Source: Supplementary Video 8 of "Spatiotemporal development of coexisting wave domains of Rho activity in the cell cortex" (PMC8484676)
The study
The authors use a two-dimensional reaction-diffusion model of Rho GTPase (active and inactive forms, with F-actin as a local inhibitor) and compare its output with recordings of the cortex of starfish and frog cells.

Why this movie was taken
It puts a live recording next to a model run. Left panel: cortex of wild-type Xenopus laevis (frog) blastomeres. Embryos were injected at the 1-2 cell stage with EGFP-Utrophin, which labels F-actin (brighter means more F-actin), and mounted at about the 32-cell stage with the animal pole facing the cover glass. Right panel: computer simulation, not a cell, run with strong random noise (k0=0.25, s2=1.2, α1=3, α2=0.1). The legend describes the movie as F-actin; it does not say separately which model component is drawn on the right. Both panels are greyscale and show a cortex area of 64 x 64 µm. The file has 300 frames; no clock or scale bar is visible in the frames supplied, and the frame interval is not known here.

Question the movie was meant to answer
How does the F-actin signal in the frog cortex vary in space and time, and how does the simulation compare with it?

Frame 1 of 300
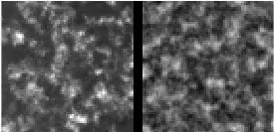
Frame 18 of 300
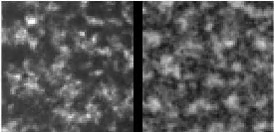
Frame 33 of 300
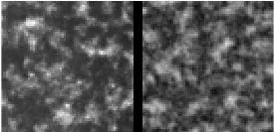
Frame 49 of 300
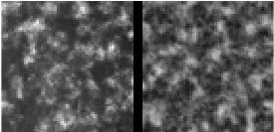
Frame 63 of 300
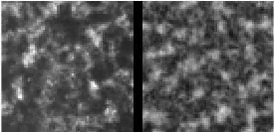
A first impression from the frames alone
The model matches patch size and decay but carries a hidden rhythm that the live cortex does not share overall. Both panels lose half their correlation within about 2.5 µm and 17-20 frames. Yet simulated sites recur about every 100 frames, with sites 7-9 µm away in opposite phase, and patches glide by several µm, whereas live clusters mostly change in place. Inference: even under strong noise the simulation seems close to an oscillatory or wave state, while live sites may be excitable, randomly triggered and pinned. Visual similarity would then hide different dynamics.

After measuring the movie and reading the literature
Frog cortex model ticks; live recording does not
In one side-by-side movie, the simulated frog cortex looks like the real one frame by frame, but its patches return about every 102 frames with out-of-step neighbours, a rhythm not detected in the one live recording.

The movie sets one frog blastomere field labelled for F-actin beside one noisy Rho/F-actin simulation. Frame by frame they look alike. Over time they differ. No second blastomere recording is available, so this concerns one field and the cause is untested.

The simulated cortex oscillates. Its autocorrelation swings to -0.48 at 50 frames, +0.32 at 100, about -0.2 near 155 and +0.15 near 205, and sites 8 µm apart are in opposite phase. This holds in 16 of 16 tiles and both halves. The live field decays to a low plateau without a return. A rhythm index is 0.70 in the simulation and -0.06 live; mixing in 20% of simulated variance raises the live value to 0.12, so a strong shared rhythm would have been seen. A weak or variable one would not: 6 of 16 live tiles dip slightly, median event intervals overlap (99 and 105 frames), and the live oocyte movie has a weak dip with an index of 0.07 against 0.37 for its simulation.

Other parts of the first reading weaken. Raw half-decay is 26 frames live and 17-18 simulated, closer only after detrending. Apparent gliding is as large in random fields without propagation. Live sites show no fine-scale long-term memory, so pinning is unsupported.

Why does the model tick? I rebuilt it, assuming the diffusion constants. At the frog parameters the uniform state is unstable to oscillating waves of about 22 µm, and F-actin oscillates at 105-111 time units in three of three noisy seeds, and also without noise, close to the movie's 102 frames. Slightly stronger inhibition (s2 = 1.3), outside the instability, kept the half-decay at 18 and abolished the rhythm, in one seed; its intensity skew still falls short of the live cell. A damped, noise-driven cortex is plausible but inferred. A live oscillator with variable period is not excluded, and frog embryo waves are reported to have a cell-cycle-dependent period.

The source paper holds the ingredients. Methods say frog autocorrelation is not periodic and that time was scaled by matching the drop to one half. Supplementary Figs S8D and S9D plot both autocorrelations, but could not be displayed. The text reports good agreement from image texture. Noisy, spatially chaotic Rho patterns hiding a clock were described in another model (PMC9206115).

What remains is a measured mismatch: texture and half-decay do not fix the dynamical regime. It is a caution about model fitting, not a new biological phenomenon.

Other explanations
1. Live cortex oscillates, but with a period that varies by site or time, smearing the mean correlation. For: frog embryo waves are reported to have a period that changes with the cell cycle; 6 of 16 tiles dip slightly; median event interval 99 frames. Against: no consistent tile or half-movie rhythm. Not excluded; about 35%.
2. Live cortex is damped or excitable and noise-driven. For: monotonic whole-field decay; rebuilt s2=1.3 model (1 seed). Against: one short recording; skew unmatched. About 45%.
3. Codec, drift or brightness gradient hides a live rhythm. Against: both panels share one file, detrending reveals nothing, 20% admixture is detected. About 5%.
4. Simulated rhythm is a playback or looping artefact. Against: damped multi-peak decay, and reproduced in 3 of 3 independent rebuilt seeds. Below 3%.
5. Fixed heterogeneity pins live sites. Against: no fine-scale long-lag memory above null. About 10%.

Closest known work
PMC8484676 (source; opened): same movies; states live aperiodicity and plots both autocorrelations (not viewable); does not draw the contrast in the text read.
PMC9206115 (nearest; passages opened): a noisy Rho/F-actin model near the wave instability, 'Despite a chaotic spatial appearance, kymographs of these dynamics revealed a remarkable periodicity in time'. Same hidden rhythm; different equations and cells (Ect2/RGA-3/4 oocytes).
PMC10918254 (passages opened): frog embryo F-actin waves with a cell-cycle-dependent period, fading to low-amplitude flickers by late blastula. Reports a period, which counts against a wholly aperiodic cortex; no model comparison in the passages read.
PMC4905281 and PMC9000090: search abstracts only.
Left as new: measured size of the mismatch in this published model-cell pair, and that a small step in s2 removes the rhythm in a rebuild.

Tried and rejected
Gliding in simulation versus in-place live patches: matches separable surrogates. Pinned sites: no long-lag memory above null. Site-level intervals: medians 99 and 105 overlap and events are too few to classify the live process. Time asymmetry: skew of change -0.01 live, 0.33 simulation, not pursued. Displaying supplement figures failed twice. Not run: more seeds at s2=1.3, and added fixed heterogeneity.

